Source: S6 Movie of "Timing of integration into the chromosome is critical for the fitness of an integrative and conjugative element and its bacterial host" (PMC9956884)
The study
The authors work on ICEBs1, a mobile genetic element that sits in the chromosome of the rod-shaped bacterium Bacillus subtilis and can excise, replicate and transfer to other cells. They test how integration, excision and replication of the element affect the host, using bulk assays and single-cell microscopy.

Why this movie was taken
To follow element activity and cell fate together. Strain SAM456 carries ICEBs1 Δxis, which lacks the excisionase and cannot leave the chromosome. D-xylose was added to liquid culture for 60 min to induce rapI, which activates the element; cells were then washed and placed on a nutrient-rich agarose pad. Red is mApple driven by the element's Pxis promoter, placed elsewhere in the chromosome: little or no red is expected while the element's repressor is active, more if the element is activated or absent. The grey image looks like phase contrast. The pad contained DAPI (DNA stain), but whether it is displayed is unsure. Stated imaging: every 15 min for 45 min, then every 3 min for 2.25 h, at 37 °C. The first and last frames show no clock or scale bar.

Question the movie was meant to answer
How does reporter signal vary between cells and over time, and how does it relate to what each cell does?

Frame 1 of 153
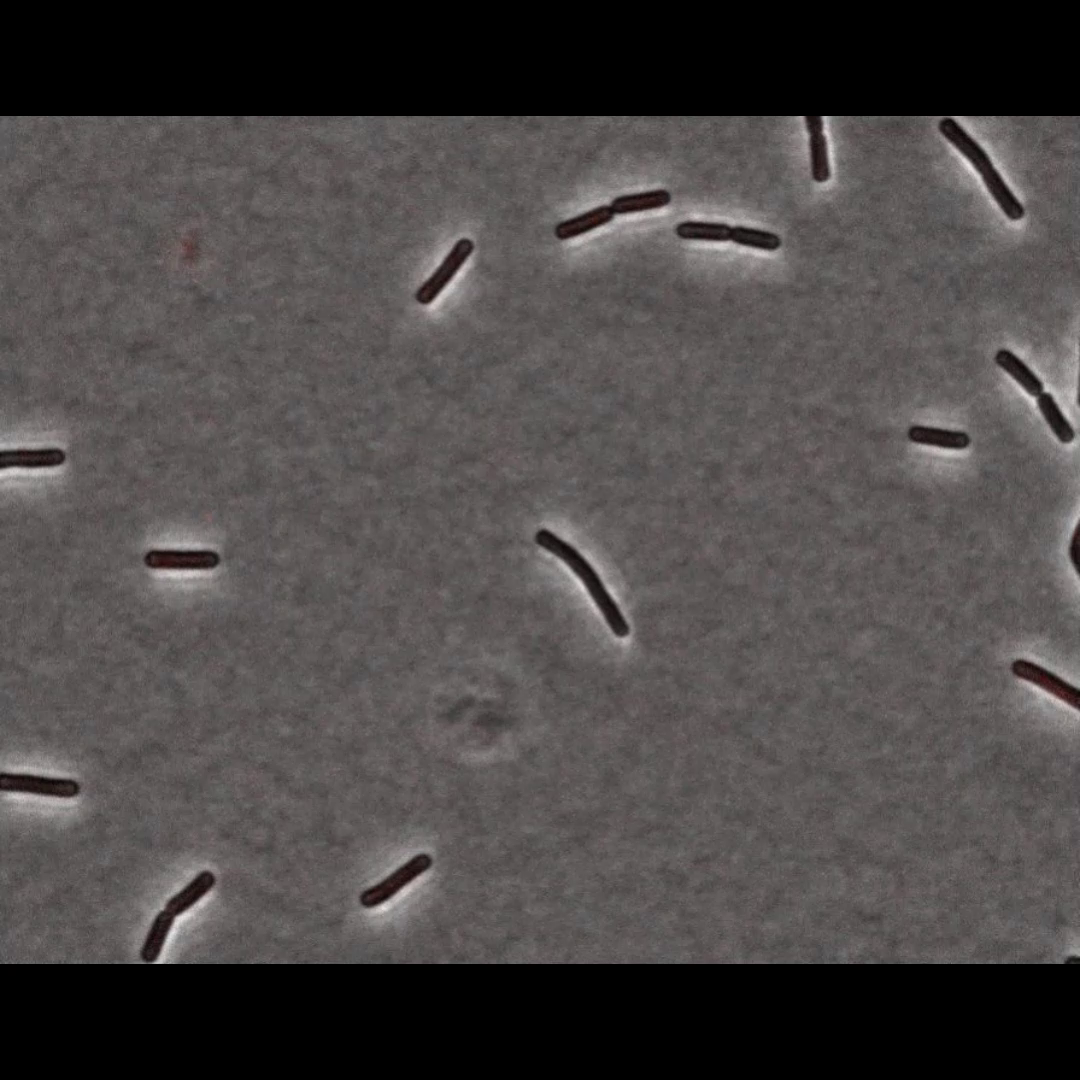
These are Bacillus subtilis rods carrying ICEBs1 locked in the chromosome. In other work, the repressor ImmR keeps the element quiet by shutting off Pxis. RapI relieves this by promoting cleavage of ImmR by the protease ImmA, and Pxis then drives the genes for excision, rolling-circle replication and conjugation. Without Xis, an activated element cannot leave. Its relaxase can still nick the origin of transfer, so replication probably starts in place and copies neighbouring host DNA too. The experiment asks what that does to individual cells, with Pxis-mApple, which sits outside the element, reporting derepression.

After the xylose pulse, the cells look intact and recently growing: smooth, phase-dark rods, several in pairs with a deep constriction between sisters, so division was under way. mApple is faint in most cells but already uneven. The rod cut off at the right edge and a short single rod on the left carry more, while the long, bent central rod shows almost none. That spread could mean unequal activation, but mApple must fold and mature, so signal lags promoter activity. The central rod may be delayed in division or may be a chain with unresolved septa. I see no lysed cells, so any cost of trapped replication is not yet visible.

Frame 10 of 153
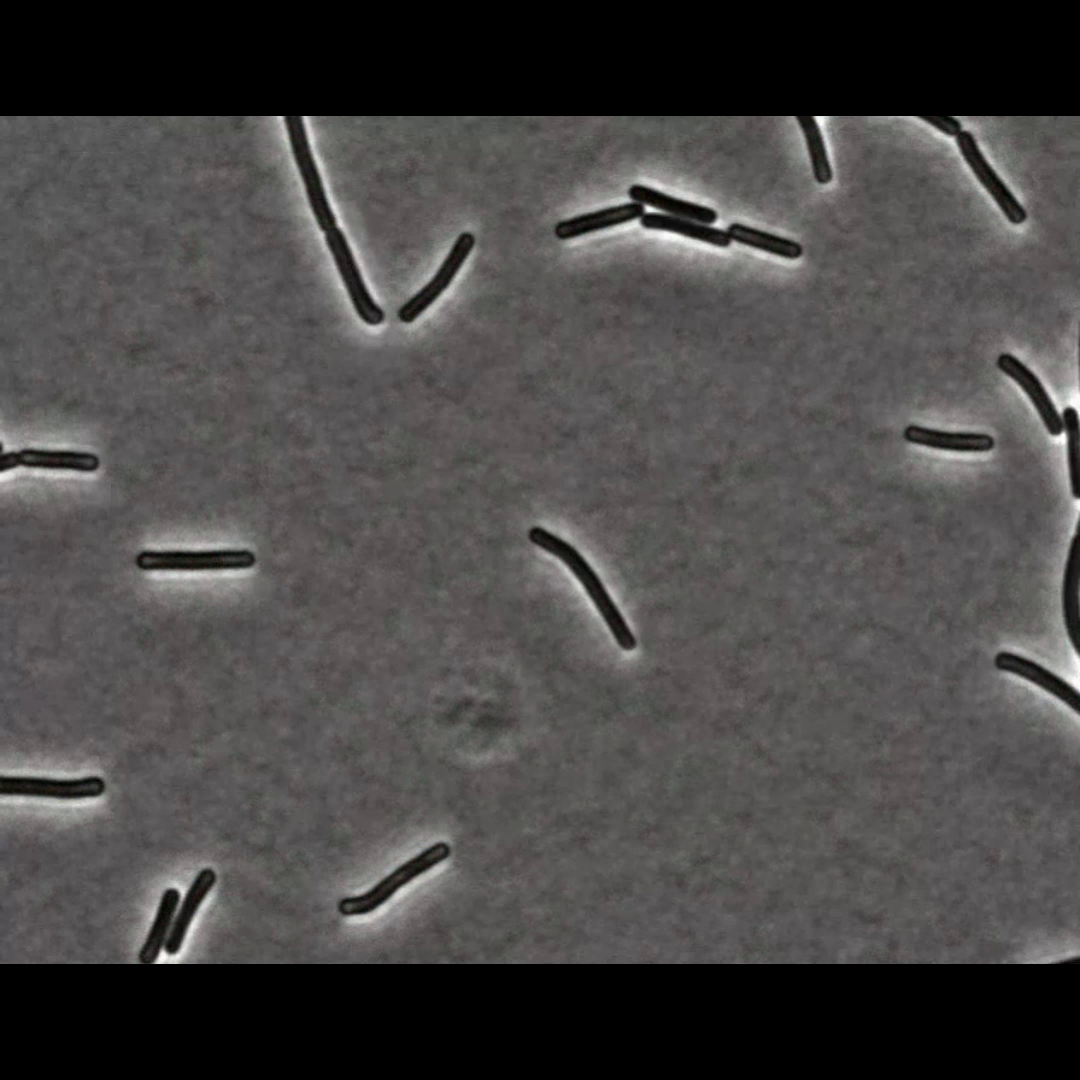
Most of these cells have derepressed Pxis, and mApple builds up four- to fivefold in the brighter ones over the first 30 min while they grow. The chain growing in from the top edge, the left-hand pair of the upper cluster, the rod cut off by the right edge and the left-hand single rod become strongest. The pulse has been washed out, so this rise probably combines lingering RapI activity with maturation of existing mApple. The two lower-left sisters still match closely, but in the right-edge pair one sister lights up while the other stays almost silent, so activation can already differ between adjoining sisters. The diagonal rod near the top stays dim, perhaps because ImmR has regained control and growth dilutes its mApple.

The central rod never shows appreciable mApple, so its Pxis probably stayed repressed. It lengthens only about 20% in 45 min, whereas several reporter-positive rods lengthen by half or more. Activation therefore has not stopped growth yet, and this silent cell may be generally less active.

Sisters at the lower left hinge apart and settle side by side, as expected when hydrolases split the septal wall. The mApple loss in every cell at once at the end is most likely a missing fluorescence exposure, not renewed repression. No cell has lysed.

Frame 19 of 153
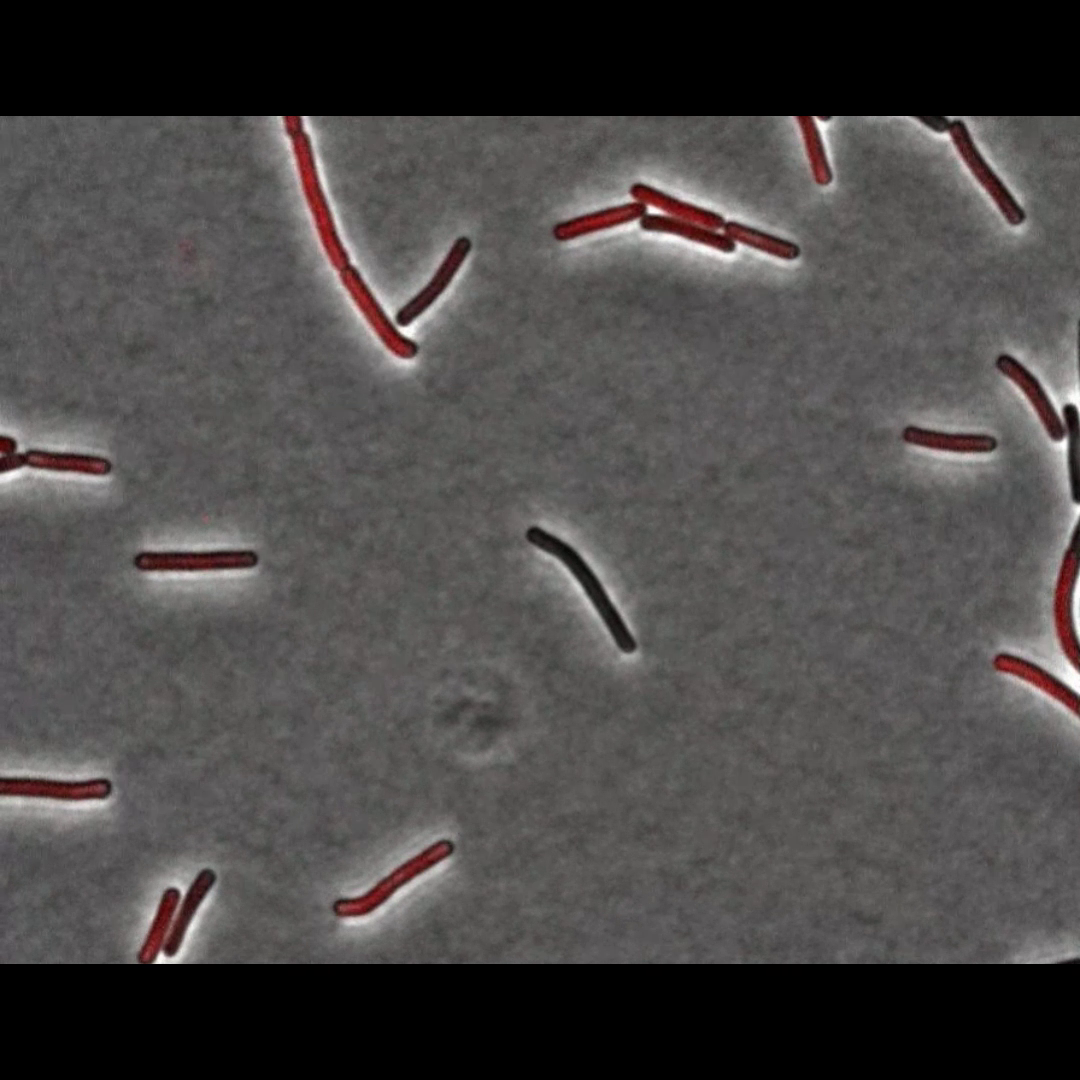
Pxis-mApple returns in the same cells with much the same ranking, confirming that its disappearance was a missing exposure and not renewed repression. The element's derepressed state therefore persists: the top-left chain, the right-edge rod, the bent lower rod and the upper rods of the four-cell cluster stay strong. The isolated right-hand rod instead loses almost half its mApple between two exposures 6 min apart. It hardly elongates meanwhile, and other cells keep their brightness, so neither dilution nor bleaching explains the drop well; degradation, leakage or a slight tilt out of focus could.

The lower-left sisters have drifted apart, one now about twice as bright as the other, and the silent cell of the right-edge pair still adjoins a reporter-positive sister. ImmR or ImmA may be partitioned unevenly.

Growth is splitting too. The strongly activated chain pushes its tip past the diagonal rod and the bent lower rod extends, but the isolated left and right rods and the diagonal rod, which had grown well, now lengthen by no more than several percent in 9 min. Derepression is thus compatible with growth in some cells while others begin to stall. The silent central rod barely lengthens, and no cell has lysed.

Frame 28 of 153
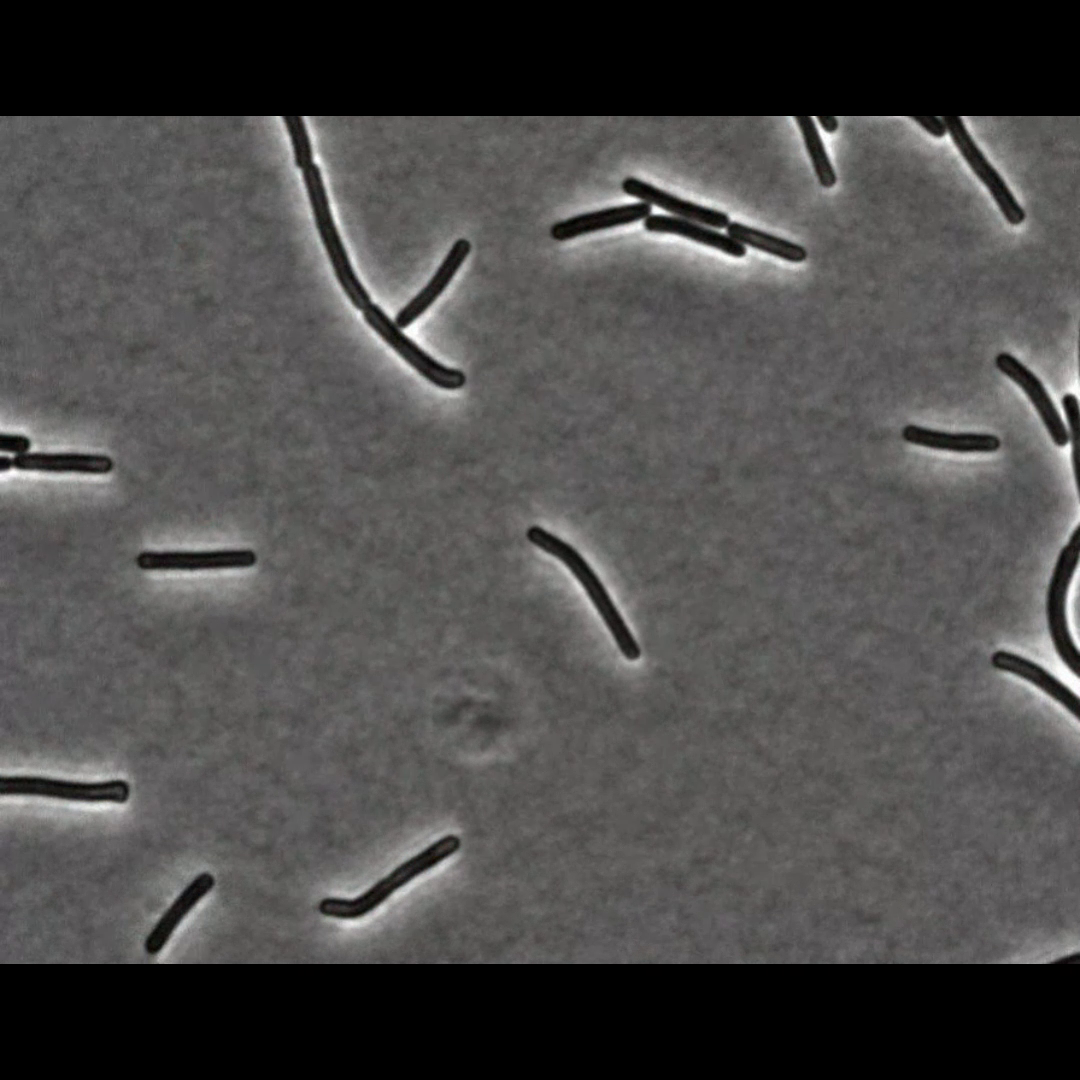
Growth is now diverging among reporter-positive cells, so derepression alone does not predict who slows. The strongly activated top-left chain still elongates, each visible cell by about 10%, driving its tip further past the diagonal rod; the bent lower rod gains perhaps 15%. The reporter-positive left rod and the dim diagonal rod still hardly lengthen, while the silent central rod gains about 5%. In-place replication may be damaging the chromosome in stalled cells, but the frames cannot show this.

The brighter sister of the lower-left pair vanishes abruptly and its dimmer partner swings into the space. This may be the first lysis, but with no ghost visible and the cell lying at the field's edge, it could have slipped out of view.

mApple reappears midway with similar ranking, so its absence now again reflects a missing exposure.

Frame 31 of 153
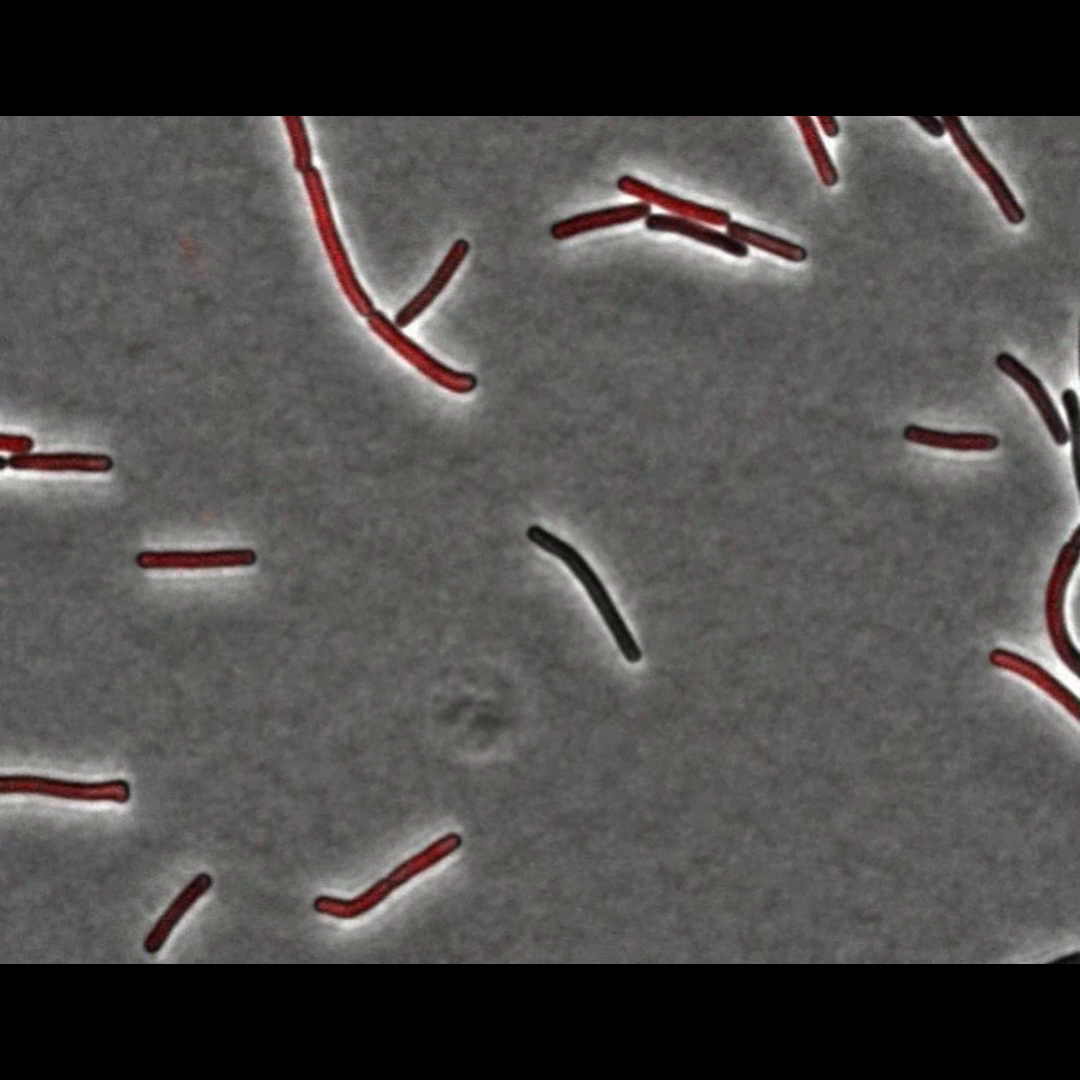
The cells that derepressed Pxis most strongly are also the ones still visibly growing. The bright tip cell of the top-left chain advances by roughly a tenth of its length. The brightest rod of the upper cluster and the bent lower rod extend slightly, and a faint notch midway along the bent rod may be a forming septum. The moderately bright single rods at left and right, the dim diagonal rod and the short lower-left rod barely change.

This pattern argues against mApple level simply scaling with harm. Causation may partly run the other way: a cell whose chromosome or metabolism is failing probably makes less protein, so its reporter plateaus even if Pxis is open. Strong signal may therefore mark cells still able to synthesise protein, with damage perhaps appearing later.

The central rod remains silent and lengthens by only a few percent, so poor growth here does not require detectable derepression. Signal ranking is otherwise unchanged, and no cell visibly lyses.

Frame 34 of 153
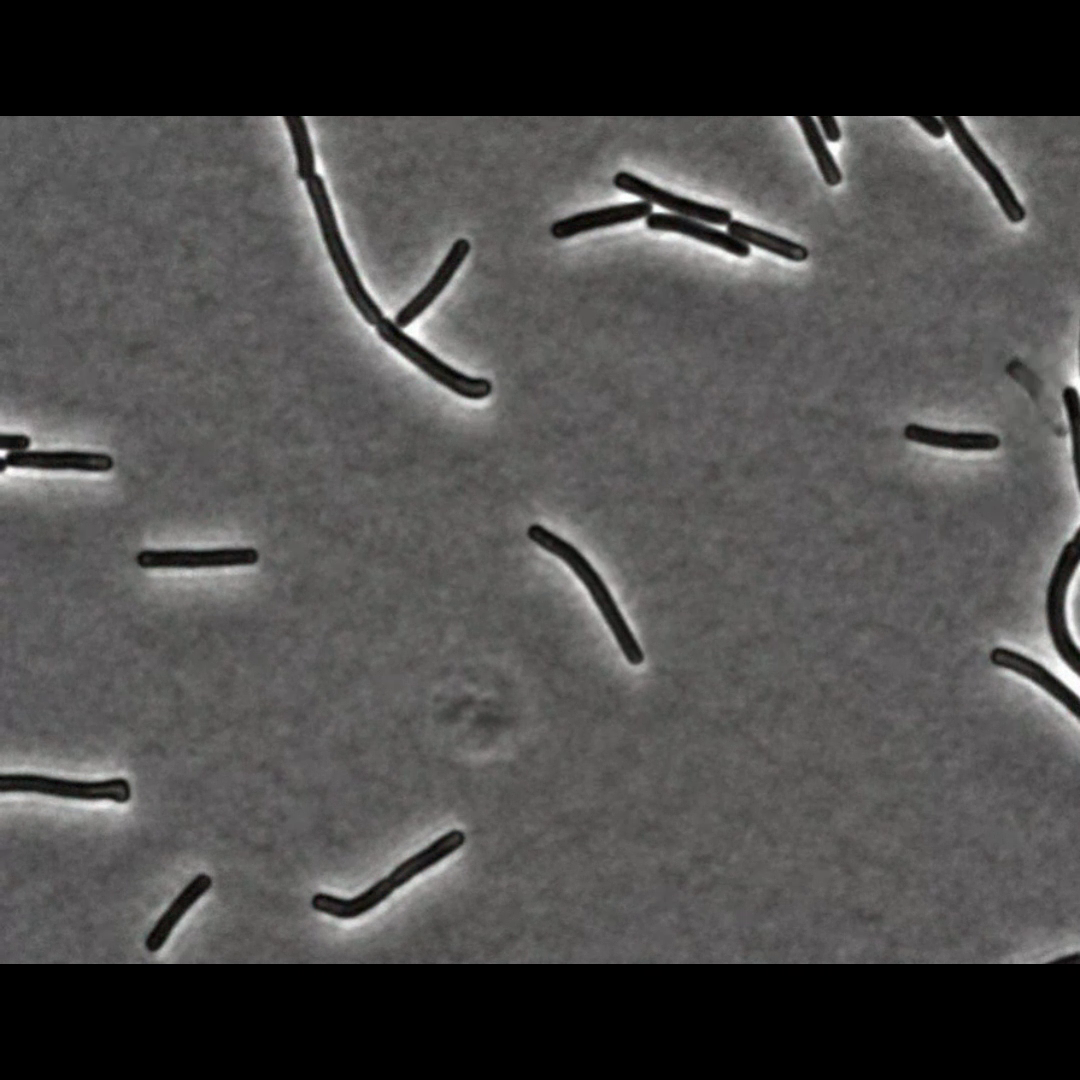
A cell has now clearly lysed. The short rod near the right edge, beside its mApple-silent neighbour, loses its phase-dark body and leaves a pale ghost with some material still at its upper pole. Its envelope has therefore failed and most of its cytoplasm has escaped. The loss occurs within one 3-min step, which fits sudden wall rupture under turgor better than slow decline. This cell carried only weak mApple, fading over its last two exposures, and had looked intact, so neither reporter strength nor shape announced its death.

In-place replication could have damaged its chromosome, though that is a guess. In other B. subtilis work, DNA damage can induce resident prophages whose enzymes lyse the host, but activating an ICEBs1 that can excise is not enough to activate SPβ and PBSX (PMC11841131). In a companion movie of this study, made to test SPβ, PBSX and skin, cells also lysed. Prophage lysis is therefore a less likely cause here, and unrelated autolysis remains possible. The earlier disappearance at lower left left no ghost, so it is weaker evidence of lysis.

The strongly derepressed top-left chain keeps elongating, while the isolated rods at left and right barely change. The missing mApple exposure prevents comparing reporter levels.

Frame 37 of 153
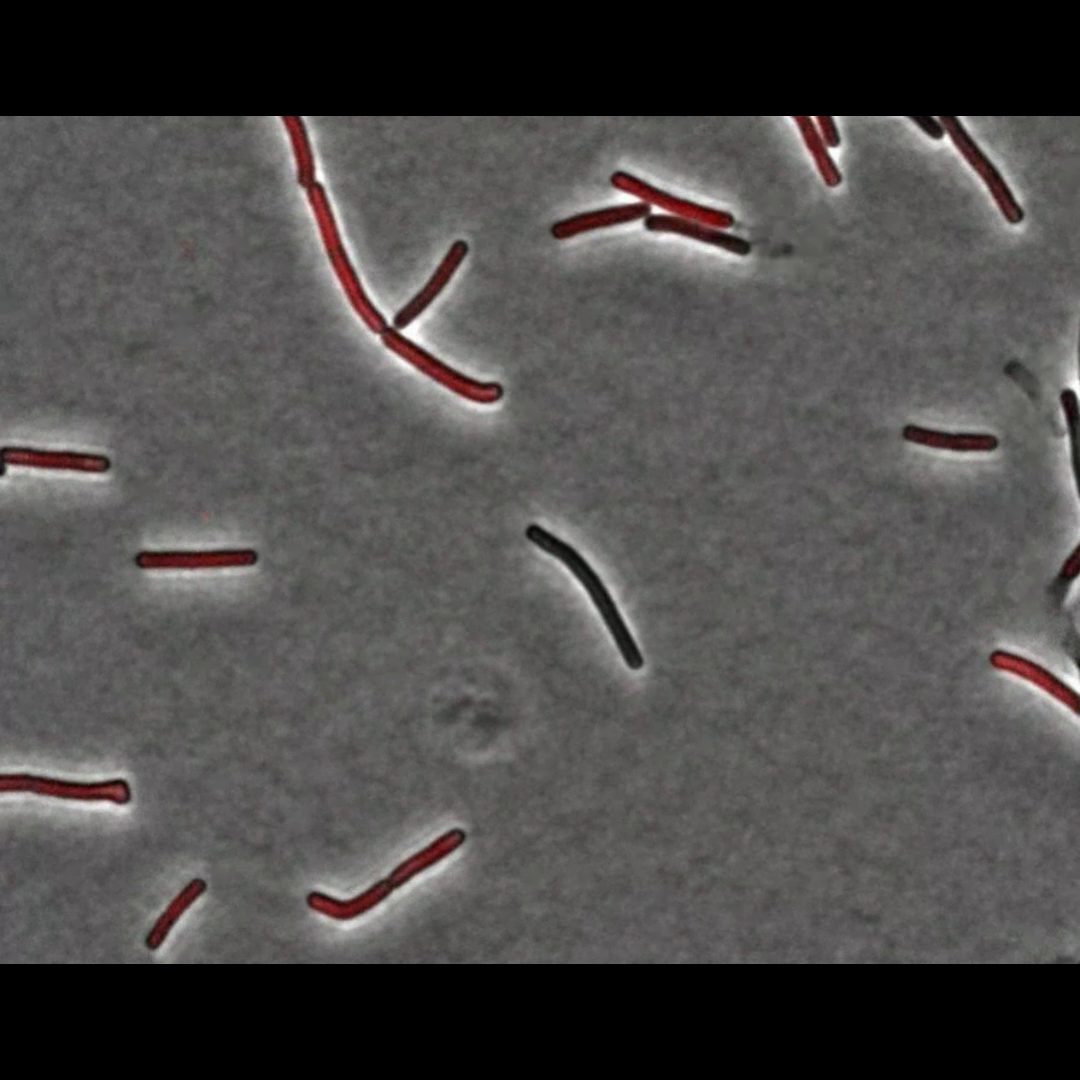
Lysis is now spreading through the population rather than being a single accident. The right-hand rod of the upper cluster loses its phase-dark body within one imaging interval and leaves only a few faint fragments. At the right edge, the curved filament breaks down over part of its length, leaving pale remains, while the piece above stays dark and keeps its mApple. A finished septum probably confined the rupture to one compartment, so this filament was likely a chain. A short cell at the left edge also vanishes, but without a ghost it may have moved out of view.

The short lower-left rod shows a different change: in one step it shrinks by about 10% in length, thins and becomes clearly brighter in mApple than at its last exposure, yet stays dark. A wall that loses turgor tension recoils this way, and losing volume would concentrate the reporter, though shrinkage alone may not account for all the brightening.

Such abrupt, scattered events fit each cell crossing a lethal threshold at its own time, as damage from in-place replication might produce; the frames cannot show the cause.

The top-left chain, strong in mApple, still elongates, and a clear constriction now divides the bent lower rod, so derepressed cells can still grow and probably divide. The central rod remains silent and intact.

